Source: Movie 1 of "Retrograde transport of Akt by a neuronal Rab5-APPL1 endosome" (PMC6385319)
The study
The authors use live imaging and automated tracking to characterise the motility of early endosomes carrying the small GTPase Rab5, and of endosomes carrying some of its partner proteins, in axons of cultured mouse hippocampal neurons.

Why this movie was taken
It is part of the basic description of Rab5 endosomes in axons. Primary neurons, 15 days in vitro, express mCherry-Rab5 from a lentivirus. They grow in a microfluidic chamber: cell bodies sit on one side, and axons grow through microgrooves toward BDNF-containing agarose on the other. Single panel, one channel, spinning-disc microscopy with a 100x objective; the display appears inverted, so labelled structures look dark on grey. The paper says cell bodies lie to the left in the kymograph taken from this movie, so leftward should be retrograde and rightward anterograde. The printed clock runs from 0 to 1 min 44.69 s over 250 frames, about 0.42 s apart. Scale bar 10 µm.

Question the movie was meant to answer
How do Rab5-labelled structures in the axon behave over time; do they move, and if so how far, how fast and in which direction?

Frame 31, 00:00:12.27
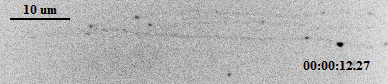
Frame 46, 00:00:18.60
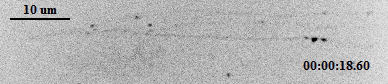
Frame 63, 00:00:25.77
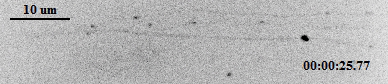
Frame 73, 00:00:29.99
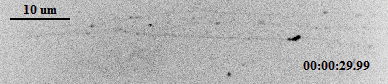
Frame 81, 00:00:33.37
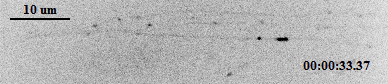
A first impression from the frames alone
Two Rab5 carriers slow at the same two places on one axon, about a minute apart. Frames: the bright cargo creeps at about 0.3 µm/s some 5-6 µm from its start (about 11-16 s), then stalls beside the first stationary punctum, about 11 µm from its start (20-27 s). The weak punctum left behind later halts about 6 µm from its own start (roughly 71-80 s), then runs about 5 µm and stops within about 0.5 µm of the first punctum's old site, staying to the end. My notes recorded the second coincidence only. Two matching places suggest that pausing is set partly by the axon and not only by each cargo. Known: microtubule ends, presynaptic boutons, mitochondria and local actin can delay axonal cargo. Inference: such features sit at these sites. Two carriers and two sites could still match by chance.

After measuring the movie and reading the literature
Two cargoes stop near one axon spot
On one axon, a bright Rab5 carrier stalled beside a parked spot and took up or hid it, and about a minute later a faint carrier stopped within 1 µm of the same place; a second claimed shared stop is loose, and chance alone could give this much agreement.

The tests that matter most did not decide for the finding. Two Rab5 carriers travelled one axon toward the cell body, and the first reader saw both slow at the same two places. At full rate, 1 of 2 sites holds up, and chance is not excluded.

At the proximal site a stationary punctum sat at x=306 px. The bright carrier stalled against it, reached near-zero speed at x=308, and moved off by about 28 s; the punctum was no longer seen. At 81-86 s the faint carrier ran 5 µm and stopped at x=302-303 until the end, about 0.6 µm from the old punctum. In between, the place showed only ordinary axon background.

At the distal site the bright carrier only slowed, to 0.32 µm/s at x=338, and had sped up by x=332. The faint carrier halted for 9 s at x=333-335. That is nearby but not the same behaviour.

Two carriers give little power. The two dwell profiles agree with p=0.14. Two halts both placed as seen have p=0.07-0.09, with windows chosen afterwards. For the proximal site alone, 21% of the shared stretch would count as a match.

Do parked organelles mark the stops? The bright carrier nearly stopped at 2 of 6 residents, slowed at 1, and crossed 3 at 0.75 µm/s or faster. Its longest pause, x=201, was far from all of them. In the one other testable field, Supp movie 1, a first analysis favoured the link (p=0.008), but re-running it with the carriers masked gave p≤0.05 in only 11 of 27 variants, and in 2 of 9 using residents seen before 10 s. The two longest tracks there shared no pause pattern (p=0.30 and 0.87). In movie 3 a carrier crossed a static punctum without an obvious stop.

I therefore put a local axonal feature at about 45% for the proximal site, level with chance. Docking with the resident could account for the bright carrier's stall but not the faint one's stop. The feature, if any, is unidentified: no marker was imaged.

Fig. 1B of the paper displays both tracks and stops without comment; I found no pause-position analysis in the text read. Repeated pausing at shared positions is known and far better counted in C. elegans, stationary cargo is a recognised obstacle, and retrograde organelles stop at boutons in hippocampal axons. What remains new is one event: refilling of a vacated place.

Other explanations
1. Chance overlap of frequent pauses (about 45%, equal to the best explanation). For: p=0.14; 0.21 for site 2 alone. Against: site 2 agrees within 1 µm and had a resident first.

2. The bright carrier stalled at site 2 because it docked with or merged with the resident (about 35% as a contributor, compatible with either of the above). For: they touch from about 20 s and the punctum is not seen there after the bright carrier leaves. Against: it cannot explain the faint carrier stopping at an empty site. Merging itself is inferred.

3. Bend or focus effect (about 10%). For: the traced path bends near x=305 and 335. Against: the faint carrier shows a real plateau and a sharp run.

4. Residue left by the bright carrier captures the faint one (about 5%). Against: profile at the site equals its neighbours during 42-80 s; dim residue would be missed.

5. Drift or duplicated frames: rejected.

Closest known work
Nearest opened: PMC7873188 (passages). Synaptic vesicle precursors in C. elegans axons pause repeatedly at the same positions, assigned to microtubule ends; stops at positions of already stalled vesicles were set aside as ambiguous. Same: shared pause positions, with some vesicles passing. Differs: organism, cargo, and many events per site (at least 5 pauses). Left as new here: only one Rab5 example in mouse axons.
PMC6823667 (review, passages): stationary cargo and actin-rich regions impede moving cargo (citing Sood 2018); it lists Che 2016, 'Cargos slow down when crossing stationary organelles'.
PMC4695265 (Che 2016): tried, not in the open collection; known by title only.
PMC6884526 (passages): SIPA1L2/LC3 amphisomes in rat hippocampal axons stop preferentially at active boutons. Differs in organelle and in having a bouton marker.
PMC9008462 (passages): notes NGF endosome pauses attributed to local axonal structures (citing Chowdary 2012); own data in sensory neurons.
PMC6333918 (abstract only): late endosomes often pause on mitochondria.

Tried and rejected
Drift and repeated frames: rejected. Swelling or residue at the empty site 2: not seen, while the same profile shows the punctum before and the faint carrier after. A general pause match in Supp movie 1: not found for the longest pair. Residents predicting pauses there: p=0.008 at first, but it depends on threshold and on the time window used (11 of 27 variants at p≤0.05), so it is not counted as a repeat. Short-range dwell matches there (Ap v B p=0.02; A v Ap no shift as good) are not relied on: tracks were guided by eye and A and Ap converge; D v B gave p=0.15. My earlier statement that the three objects differ 20-fold in signal is withdrawn: it compared different measures.

